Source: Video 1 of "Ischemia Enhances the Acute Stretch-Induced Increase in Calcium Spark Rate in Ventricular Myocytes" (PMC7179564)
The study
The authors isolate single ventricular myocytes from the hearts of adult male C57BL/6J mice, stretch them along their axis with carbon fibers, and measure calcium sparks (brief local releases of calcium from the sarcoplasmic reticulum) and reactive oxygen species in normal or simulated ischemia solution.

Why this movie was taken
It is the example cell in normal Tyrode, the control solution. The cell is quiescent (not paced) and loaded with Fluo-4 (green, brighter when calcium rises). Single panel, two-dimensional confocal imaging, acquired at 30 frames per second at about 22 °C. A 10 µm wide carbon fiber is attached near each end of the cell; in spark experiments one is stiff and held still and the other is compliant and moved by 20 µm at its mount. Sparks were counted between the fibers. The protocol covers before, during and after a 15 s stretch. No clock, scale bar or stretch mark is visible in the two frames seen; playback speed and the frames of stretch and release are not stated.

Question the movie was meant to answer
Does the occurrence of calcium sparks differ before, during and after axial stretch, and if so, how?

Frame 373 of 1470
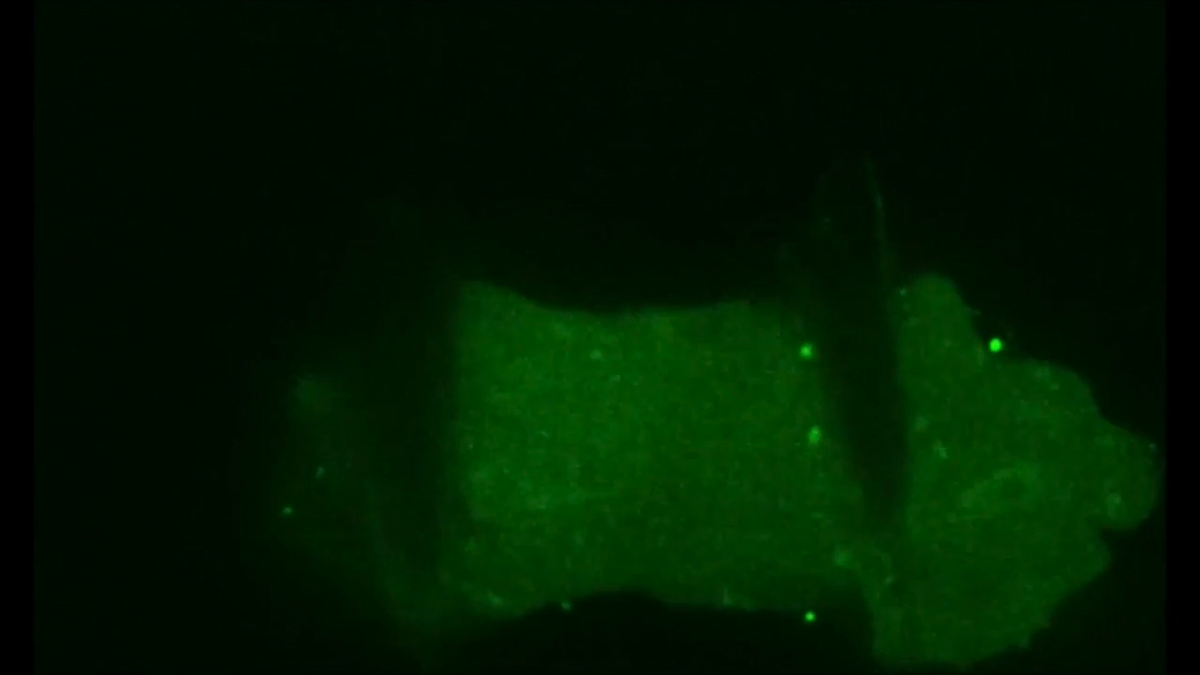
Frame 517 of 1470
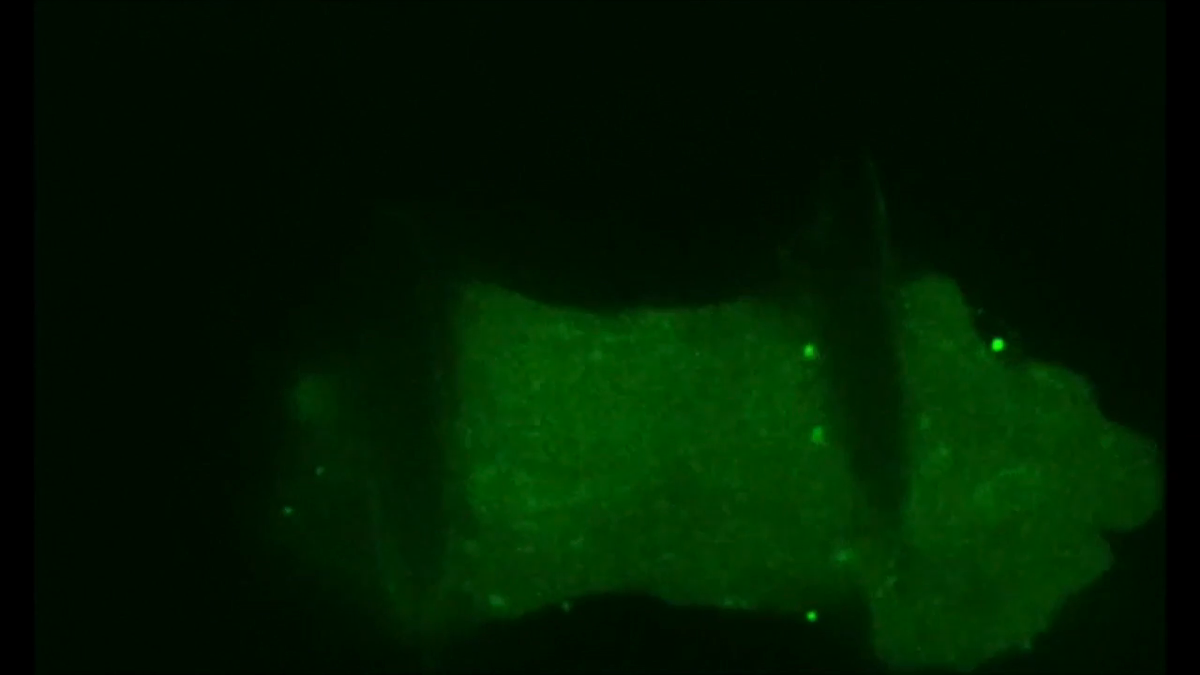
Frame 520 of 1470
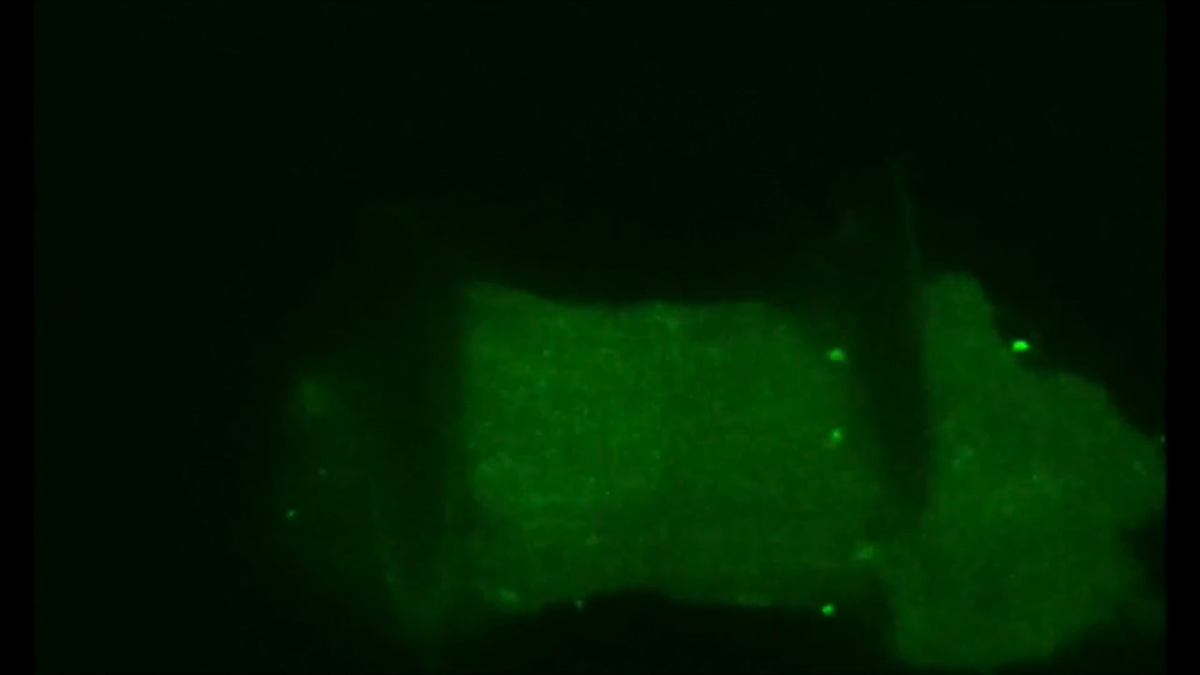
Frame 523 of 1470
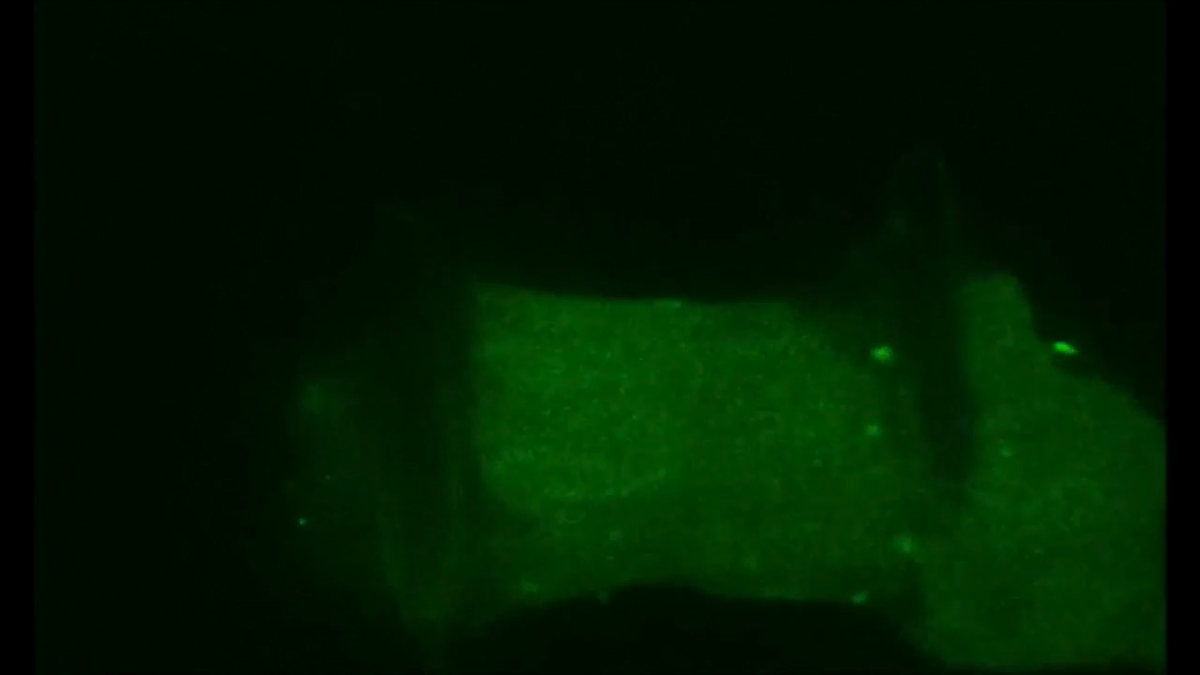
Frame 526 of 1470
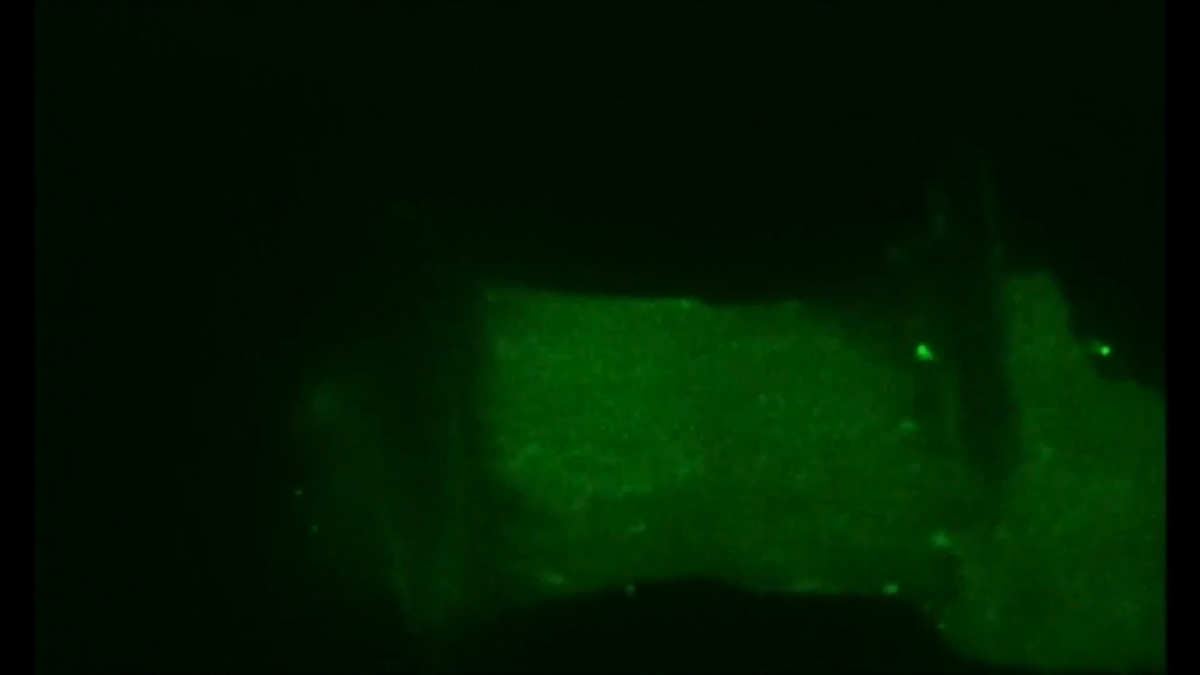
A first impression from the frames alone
One repeating spark site falls silent during the held stretch, then fires about ten times after release. Seen: the notes place sparks at this site at about 301, 328 and 508, none during the hold, and about ten after release (1009, 1036, 1081, 1108, 1132, 1156, 1216, 1246, 1324, 1426). The sheets show the patch clearly at 1009, 1216 and 1426. This site accounts for most of the apparent rise after stretch. Established: in other work stretch is expected to raise RyR2 opening, so silence under load followed by rebound would be the opposite pattern. Inference: the cluster could be inhibited by local strain and sensitized after unloading, for example by lasting NOX2 oxidation or a fuller local store. The main alternative is focus, because the cell near the pulled fiber dims with a rounded shoulder from about 526 to 965, as if it had left the focal plane.

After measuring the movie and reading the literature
Calcium spark site fires more after stretch release
In one heart muscle cell, one spot gave 5 calcium sparks before stretch, at most 2 doubtful ones during it and 15 after release, but that part of the cell probably shifted relative to the microscope's optical slice, so neither silence nor rebound is shown.

The test that would decide this, a z-stack through the hold, cannot be made from the movie, and the 30 frames per second check could not be run because only every third frame was available. What follows concerns one site in one cell.

Calcium sparks come from clusters of release channels fixed in the cell, and some fire repeatedly. The site the reader described is real. It gave 5 events before stretch and 15 after release, with few negative peaks of that size anywhere. The rise is modest: p = 0.023 uncorrected, 0.016 without noisy codec-refresh frames, 0.053 after allowing for choosing this site. The reader is right that it carries the rise after release, since other events number 23, 23 and 18. That steady total hides a shift, however: the left half went 7, 12, 1.

The silence is not established. No event above 15% was found near the mapped place during the hold, but two weaker ones were (631, 961), both on refresh frames, and the mapping is loose by tens of pixels. Zero against five at baseline is p = 0.07, and two is p = 0.46.

Focus is the leading explanation but is inferred. The marker nearest the site dropped from 160 to 87 within six frames of the pull, stayed low in the samples through the hold and recovered on release. Planted sparks were found 97-98% of the time at full strength, but baseline-type ones only 27% at half strength. Evidence against it: only 2 of 4 markers lost contrast, brightness was kept, and local texture did not lose sharpness. So the tissue was not simply blurred. A neighbouring plane may have come into view instead, so that a fixed site was missed while other sites were seen, as at 751 and 766.

After release the cell is notched and the marker regains only part of its contrast, so before and after are not the same view. Spark amplitudes at the site do not differ significantly (p = 0.44), so I no longer argue that better focus made the extra events visible. A real, site-restricted after-effect remains possible.

The paper reports whole-cell rates and no single site; all four figures and both movies were looked at. Recurring sites are known (PMC10205181), as is some persistence of sparks after cyclic stretch (PMC7432954). The ischemia movie is too crowded to test the pattern. I commit to a change of imaged plane for the silence at about 50%, chance at about 25%, and leave the rebound unproven. Strain inhibition, oxidation and store refilling were not tested.

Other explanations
1. Chance, with imprecise mapping (about 25%). For: against 5 baseline events, 0 in the hold gives p = 0.07 and 2 gives p = 0.46; site choice corrected, before vs after is p = 0.053. Against: the site is the most active place in the cell after release (15 of 33 events).
2. Real site-restricted sensitisation after release, without proven silence under load (about 15%). For: 5 vs 15 events, kept without codec-refresh frames (4 vs 14); not explained by larger amplitudes (p = 0.44). Against: corrected p = 0.053, altered geometry, one site in one cell, no repeat.
3. Strain-inhibited cluster with rebound, the first reader's proposal (about 7%). For: 0 hold events > 0.15; texture sharpness kept. Against: marker B, two possible hold events, and prior work finding more sparks under stretch. NOX2 oxidation or a fuller store was not tested at all.
4. Compression noise creating most events (about 3%). Only 2 of the 20 site events before and after (301, 1081) are on refresh frames, but both hold candidates are.

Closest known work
Nearest: PMC10205181 (opened by keyword), recurring spark sites mapped over 15 s in rat ventricular myocytes. Same: one place fires repeatedly. Differs: no stretch protocol in the passages read.
PMC7432954 (opened by keyword): static stretch rapidly raises spark frequency; sparks outlast cyclic stretch. Differs: frequencies from linescans; no site followed in the passages read.
PMC8152234 (opened): model with about twofold sparks in stretch, back to baseline at resting length, and an acknowledged mismatch with experiment on return under X-ROS inhibition. Differs: no single-site data in the passages read.
PMC7179564 (source, opened): population rates.
PMC3522525 (Iribe 2009): not openable; its title (reference list) calls the effect acute and transient.
Left as new: following one recurrent site across stretch and release, in 1 cell, with no firm result.

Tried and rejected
- Striation FFT for local sarcomere length: no peak in the compressed movie.
- Texture tracking through the ramp: correlations 0.3-0.6, endpoints 73 px apart; puncta used instead.
- Single-pixel trace: missed broad events because peaks scatter; replaced by window maxima.
- Video 2 as a repeat: too crowded.
- Lower sensitivity from noise or dimming alone: rejected by full-amplitude injection, 97-98% found.
- Simple blur at the site: not supported, sharpness did not fall.
- Better focus after release, shown by brighter sparks: claimed in my first draft and dropped, amplitudes p = 0.44.
- Cell-wide constancy outside the site: true only of the total; left half 7, 12, 1.

